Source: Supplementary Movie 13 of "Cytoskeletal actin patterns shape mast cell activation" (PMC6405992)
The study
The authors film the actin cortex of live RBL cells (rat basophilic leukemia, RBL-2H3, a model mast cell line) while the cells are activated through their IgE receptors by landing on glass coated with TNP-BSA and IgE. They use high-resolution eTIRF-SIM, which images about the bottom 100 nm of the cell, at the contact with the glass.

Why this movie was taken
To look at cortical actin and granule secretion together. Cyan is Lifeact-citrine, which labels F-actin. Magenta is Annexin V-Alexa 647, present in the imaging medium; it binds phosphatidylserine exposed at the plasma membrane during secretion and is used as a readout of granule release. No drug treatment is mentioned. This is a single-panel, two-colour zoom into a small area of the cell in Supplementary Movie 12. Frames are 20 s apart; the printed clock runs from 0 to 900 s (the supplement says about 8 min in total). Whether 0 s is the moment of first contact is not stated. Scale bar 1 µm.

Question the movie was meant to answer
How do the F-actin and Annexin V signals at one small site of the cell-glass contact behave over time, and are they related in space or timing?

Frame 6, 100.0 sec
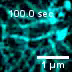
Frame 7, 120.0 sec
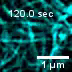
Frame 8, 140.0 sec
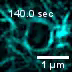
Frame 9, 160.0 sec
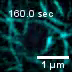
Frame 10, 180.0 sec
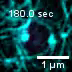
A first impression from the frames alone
A strand grid becomes an actin-ringed hole within one 20 s interval, and Annexin V appears inside it one frame later. Seen: at 120 s crossed strands cover the site. At 140 s a rounded hole with a nearly continuous Lifeact ring stands there. At 160 s a weak Annexin V haze fills the hole only, and it strengthens at 180 s. Inference: local disassembly or displacement of the cortex comes before, or accompanies, granule fusion. The order could reflect delayed Annexin V binding, so fusion may already have happened at 140 s. This is the movie's clearest spatial and temporal link between actin loss and secretion.

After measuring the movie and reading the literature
Actin hole opens where Annexin V then collects
At one spot in one mast cell, the actin mesh became a ringed hole about 0.7 µm wide between two frames 20 s apart and a secretion marker then built up in it; the authors already report this, and a faint trace of the marker is probably there when the hole is first seen, so which came first is not settled.

What cannot be shown comes first. This is one site in one cell at 20 s sampling, without a fusion marker, so neither cause nor order can be established. The patch-by-patch test for repetition did not support a fixed order.

A mast cell must get large granules through a dense actin cortex before they fuse with the membrane. The first reader saw crossed strands become a ringed hole between 120 and 140 s, with Annexin V inside at 160 s.

The hole is real. Lifeact in it falls from 78 to 29 to 16 over two frames, below every same-sized patch elsewhere in the zoom at 140 s (minimum 60); it measures about 0.72 µm. These frames are in focus. As displayed, Annexin V is absent at 140 s, just above other patches at 160 s, clear at 180 s, and confined to the hole.

The one-frame delay is weaker than it looks. The same site was found in Movie 12, frame for frame. There the hole at 140 s already holds a weak hole-shaped signal that only about 0.6% of actin-dark, Annexin-free patches match; at 120 s it is at background. Another site with a larger step between the same frames shows almost no earlier lift, so video leak is unlikely, though not excluded. Extrapolating the rise gives 122-139 s. Hole and exposure may begin within the same 20 s.

Does it repeat? Of 11 usable patches in Movie 12, lasting half-loss of actin came before Annexin V in 4, with it in 1, after it in 5, and never in 1; only 4 stood clear of matched random positions. The test misdates sites whose order is visible, so it is inconclusive rather than contrary. Of 8 detected gaps, 2 became strongly Annexin-positive. An opening alone does not guarantee Annexin V.

For this site, coupling of actin loss to a secretion-like event is the best account (about 0.6). Opening first, or fusion or deformation first with slow Annexin V binding, both remain possible; so do lift-off from the glass and coincidence.

The finding is not new. The paper describes the abrupt ~1 µm opening followed by gradual Annexin V increase, citing this movie, and plots it in Fig. 4b-d; no supplementary figure shows Annexin V. Its mean plot also shows Annexin V rising while actin still falls. Release at actin-poor regions is established in NK and T cells, and NK clearances can be independent of granules. What is left is a modest caution about order.

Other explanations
1. Cortex opens first and permits fusion (authors' reading), about 0.3. For: the Movie 13 order; 4 of 11 patches lose actin first. Against: probable Annexin V trace in the hole's first frame; 5 of 11 patches measured the other way by a weak test.
2. Fusion, or the granule or membrane pushing in, makes the hole, and Annexin V reports it late through slow binding or restricted access under the cell, about 0.3. For: rounded granule-like outline, closed ring, extrapolated onset 122-139 s, minutes-long rise. Against: no fusion marker; no Annexin V at 120 s.
1 and 2 are the two sub-cases of the coupled explanation (0.6 together) and cannot be separated here.
3. Membrane lifts off the glass or a bleb forms, darkening Lifeact in TIRF and letting Annexin V reach it, about 0.2. For: a dark spot in TIRF need not be lost actin. Against: Annexin V at the same spot is itself in the TIRF field; strands persist right beside it. Untested: no membrane or interference image.
4. Coincidence of a mesh gap with secretion, about 0.15. For: of 8 detected gaps only 2 became strongly Annexin-positive; matched controls do not separate 7 of 11 patches. Against: at this site shape and position match, and the hole lasts 22 frames.
5. Focus, splice or bleed-through artefact, about 0.05. Frames are in focus, the site is the same in Movie 12, and cyan bleed-through would put red outside the hole.

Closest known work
Nearest: PMC6405992 (the source, opened): same site, same claim. Left over here: only the probable same-frame Annexin V trace and the mixed patch-by-patch order, both cautions.
PMC4448150 (passages opened): cytotoxic T cells secrete in areas of reduced cortical actin, which recovers only after secretion; larger scale, granule marker, different cell.
PMC3172191 (passages opened): NK granules release in sub-micron hypodense actin regions, shown with pHluorin-LAMP1; clearances about granule-sized.
PMC3172219 (passages opened): NK granules dock where the mesh opens on activation; no live opening followed by Annexin V.
PMC5835143 (passages opened): TIRF-SIM of live NK cells; clearances appear and vanish stochastically, independent of granule position, as the Annexin-free gaps here would allow.
PMC8007931 (passages opened): review citing the source and describing cortical disassembly as correlating with mast cell secretion.
PMC3388092, PMC4359923, PMC8794916 (search abstracts only, not opened): actin coats or rings around granules after fusion; a precedent for rival 2.

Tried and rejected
Withdrawn: my earlier reading that actin falls before or with Annexin V across 11 Movie 12 patches, beyond matched controls. It rested on a median (0.47 of baseline one frame before onset, 0.53 at onset; random positions 0.79 and 0.75). Site by site it is 4 before, 1 same, 5 after, 1 never, and only 4 of 11 stand clear of controls. The baseline also overlaps the first aligned frames, and onset masks misdate the known site.
Threshold lags at patch centres: 28 patches, 18 with actin low first, 3 together, 7 with Annexin V first, range -100 to +180 s; drifting centres, intruding filaments and defocused frames make it unreliable.
Template match in a check failed numerically; replaced in a check.
First hole detector: 10 candidates, missed the known hole at 140 s, dropped. Second: 8 gaps including the known hole; 2 became strongly Annexin-positive (late red 45 and 150), 6 stayed at 5-13. Several are ordinary mesh gaps, so no rate is claimed.
First background set for the 140 s trace included actin-rich discs (about 2.7 SD); replaced by actin-dark patches.
Leak test: of 17 other stepping sites, several also rise in the frame before the step, which could be real onset or leak; the same-frame comparison at (374,317) is the useful one.

